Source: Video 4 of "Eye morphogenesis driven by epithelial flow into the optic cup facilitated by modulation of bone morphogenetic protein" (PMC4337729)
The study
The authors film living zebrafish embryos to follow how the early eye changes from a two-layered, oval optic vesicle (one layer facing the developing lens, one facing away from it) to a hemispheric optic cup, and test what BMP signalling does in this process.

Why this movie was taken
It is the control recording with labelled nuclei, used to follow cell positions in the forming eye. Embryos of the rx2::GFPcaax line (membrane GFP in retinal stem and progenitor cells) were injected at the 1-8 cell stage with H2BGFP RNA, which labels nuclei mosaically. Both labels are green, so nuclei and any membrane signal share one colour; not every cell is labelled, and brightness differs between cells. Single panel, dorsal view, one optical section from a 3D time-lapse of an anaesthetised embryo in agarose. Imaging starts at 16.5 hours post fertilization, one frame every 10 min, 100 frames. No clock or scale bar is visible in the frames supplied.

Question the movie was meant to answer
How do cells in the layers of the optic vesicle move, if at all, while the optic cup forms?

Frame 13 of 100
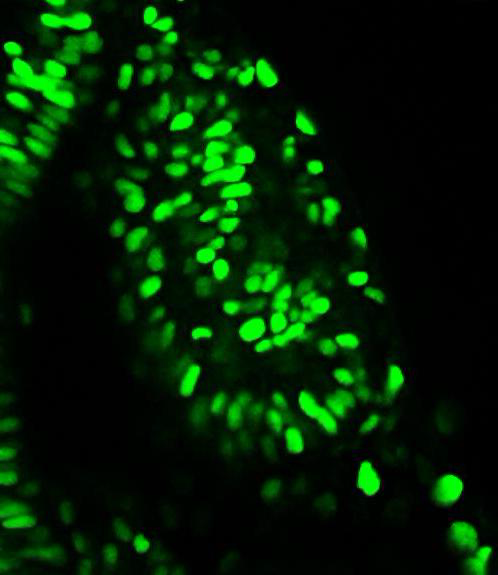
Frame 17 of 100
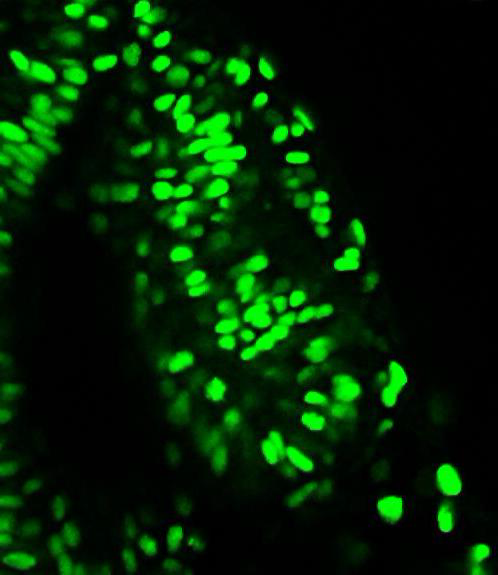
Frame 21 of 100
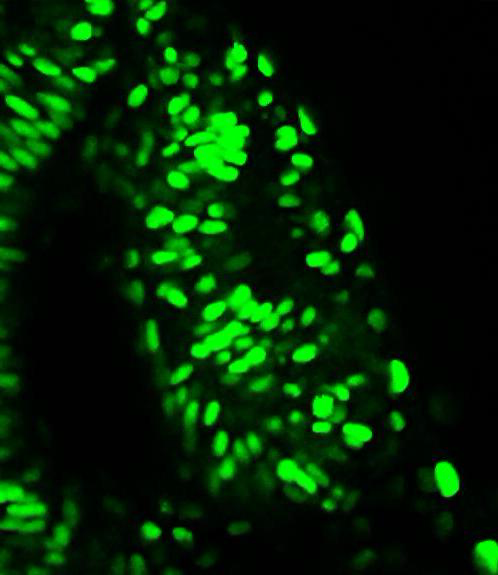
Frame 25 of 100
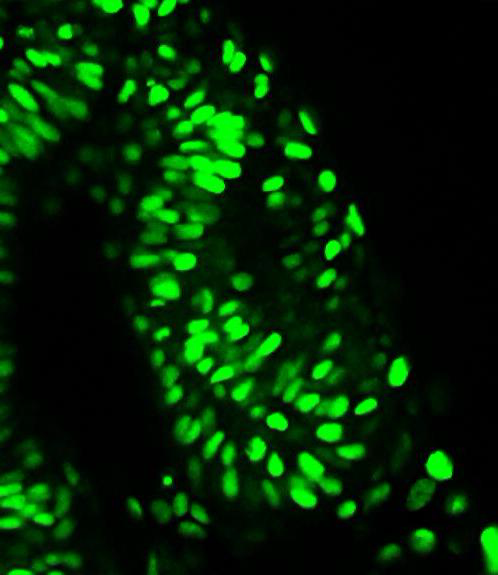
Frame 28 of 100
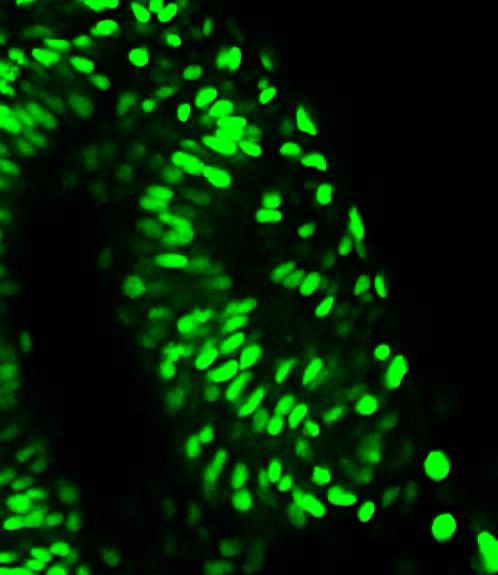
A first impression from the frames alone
Lens-averted epithelium flows around the posterior rim into the neural retina. Seen: files of nuclei behind the rim advance toward the lip, while nuclei just across the gap move away from the lip and deeper into the cup. Nuclei at the bend tilt and, around frames 59-64, line up with the lens-facing arc. Large superficial nuclei beside them barely move, so embryo drift cannot give these opposed motions. The outer layer behind the recess thins over the same period. Inference: much of the lens-averted layer is a retinal reservoir that moves as a sheet, so the cup does not form only by bending of a fixed lens-facing layer. Single identities through the bend are probable rather than certain.

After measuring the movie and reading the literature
Back layer of eye rolls into retina
As the fish eye folds into a cup, the back layer slides toward the rear rim while the retina just across from it slides away; this is real in the movie and, read as back-layer cells joining the retina, is the main published result of the paper it comes from.

First, what this movie could not show. I tried to follow single nuclei around the bend; of 34 tracks that start in the lens-averted leg, 3 reached the lens side of the rim and none reached the inner retina. One optical section every 10 min is too sparse. The thinning of the outer layer is visible but not measured.

The observed motion is nevertheless real. In frames 26-44 lens-averted nuclei move toward the lip in 15 of 15 tracks (+4.4 px/frame), while nuclei just across the gap move away from it in about 28 of 29 (-4.3). Nuclei at the bend move lensward, and five superficial tracks show no net motion then, though they drift slightly later. Whole-image drift is about 14 px over the period. Dense flow without any linking gives the same signs and reverses with frame order. Because linking was flow-guided, I tested the flow itself: it places a nucleus within 4 px of one in the next frame about twice as often as zero flow and three times as often as flipped flow. The count of turning tracks, 36 of 55 against 0 in the other sense, depends on that guidance; unguided it is 2 of 12 against 0.

The best explanation is rim involution: a sheet of lens-averted progenitors moves around the temporal rim into the neural retina. That cells complete the passage rests on published work: the authors' tracks from the lens-averted domain to the rim in this embryo, and photoconverted lens-averted patches that arrive in the lens-facing layer (PMC6395882). Drift and rotation fail; entry from other depths surely contributes.

In other movies, Video 1 shows the outer layer being absorbed, by eye. With division blocked (Video 2) the inner leg repeats clearly and the outer leg weakly. In the BMP4 embryo, where flow should stop, opposed motion is still present at frames 19-28 and fades at 28-40, while the outer layer persists; this is no clean negative.

None of this is new. The source paper calls the lens-averted epithelium a reservoir integrated by sheet-like flow around the rims, draws the flow on stills of this recording (Fig. 2A,B), tracks it (Fig. 3B) and marks the moving border in Video 3. It credits earlier work for the temporal rim, and later work takes rim involution as known (PMC8530511). The first reader recovered the published result from stills; as a new lead it scores near zero.

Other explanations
1. Embryo drift: cannot give opposite signs in two adjacent layers; about 14 px in total. About 0.01.
2. Rigid rotation of the eye: cannot give opposed motion across a narrow gap about a pivot inside the rim; the paper dates eye rotation to 24-36 hpf, after the flow. About 0.01.
3. Nuclei entering from other depths: not excluded by one section, and surely contributes (42 of 54 virtual particles and 31 of 34 tracks did not reach the lens side); alone it does not explain directed motion. As main cause about 0.02.
4. Local division: the paper reports flow under aphidicolin; my measurement there agrees for the inner leg and is weak for the outer leg. As main cause about 0.01.
5. Basal constriction and bending of a fixed lens-facing layer: real and parallel, but does not by itself move the lens-averted layer toward the rim.
6. Interkinetic migration: across the layer, not along it (inference).

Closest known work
PMC4337729 (source, opened): same movie, same claim, plus nasal flow, stem-cell origin and BMP control. Nothing in the finding is left as new.
PMC6395882 (opened in passages): photoconverted lens-averted cells travel over the distal rim into the lens-facing layer; same process, stronger lineage test, centred on the optic fissure.
PMC8530511 (opened in passages): describes rim involution or epithelial flow as known, citing Li 2000, Picker 2009, Kwan 2012, Heermann 2015, Sidhaye and Norden 2017; differs in treating pigment epithelium stretching.
PMC5380436 (Sidhaye and Norden 2017; abstract opening only): active migration of connected epithelial cells into the retinal neuroepithelium.
PMC2751823 (Picker 2009; abstract opening only); the source credits it for the temporal rim.
Kwan 2012 was not found by search and is known here only from citations.

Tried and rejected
Rotation count 36 of 55 kept only as flow-guided: unguided linking gives 2 of 12. Whole-bend single-nucleus tracking failed, 0 of 34. Kymographs for outer-layer thinning inconclusive. Flow arrows in the upper eye at frames 55-64 are long, parallel and implausible, a flow failure, not used. BMP4 is not a clean negative by my measure. The second high-sweep track lies within the inner layer and is no rim crossing. Drift and frame-order artefacts rejected.

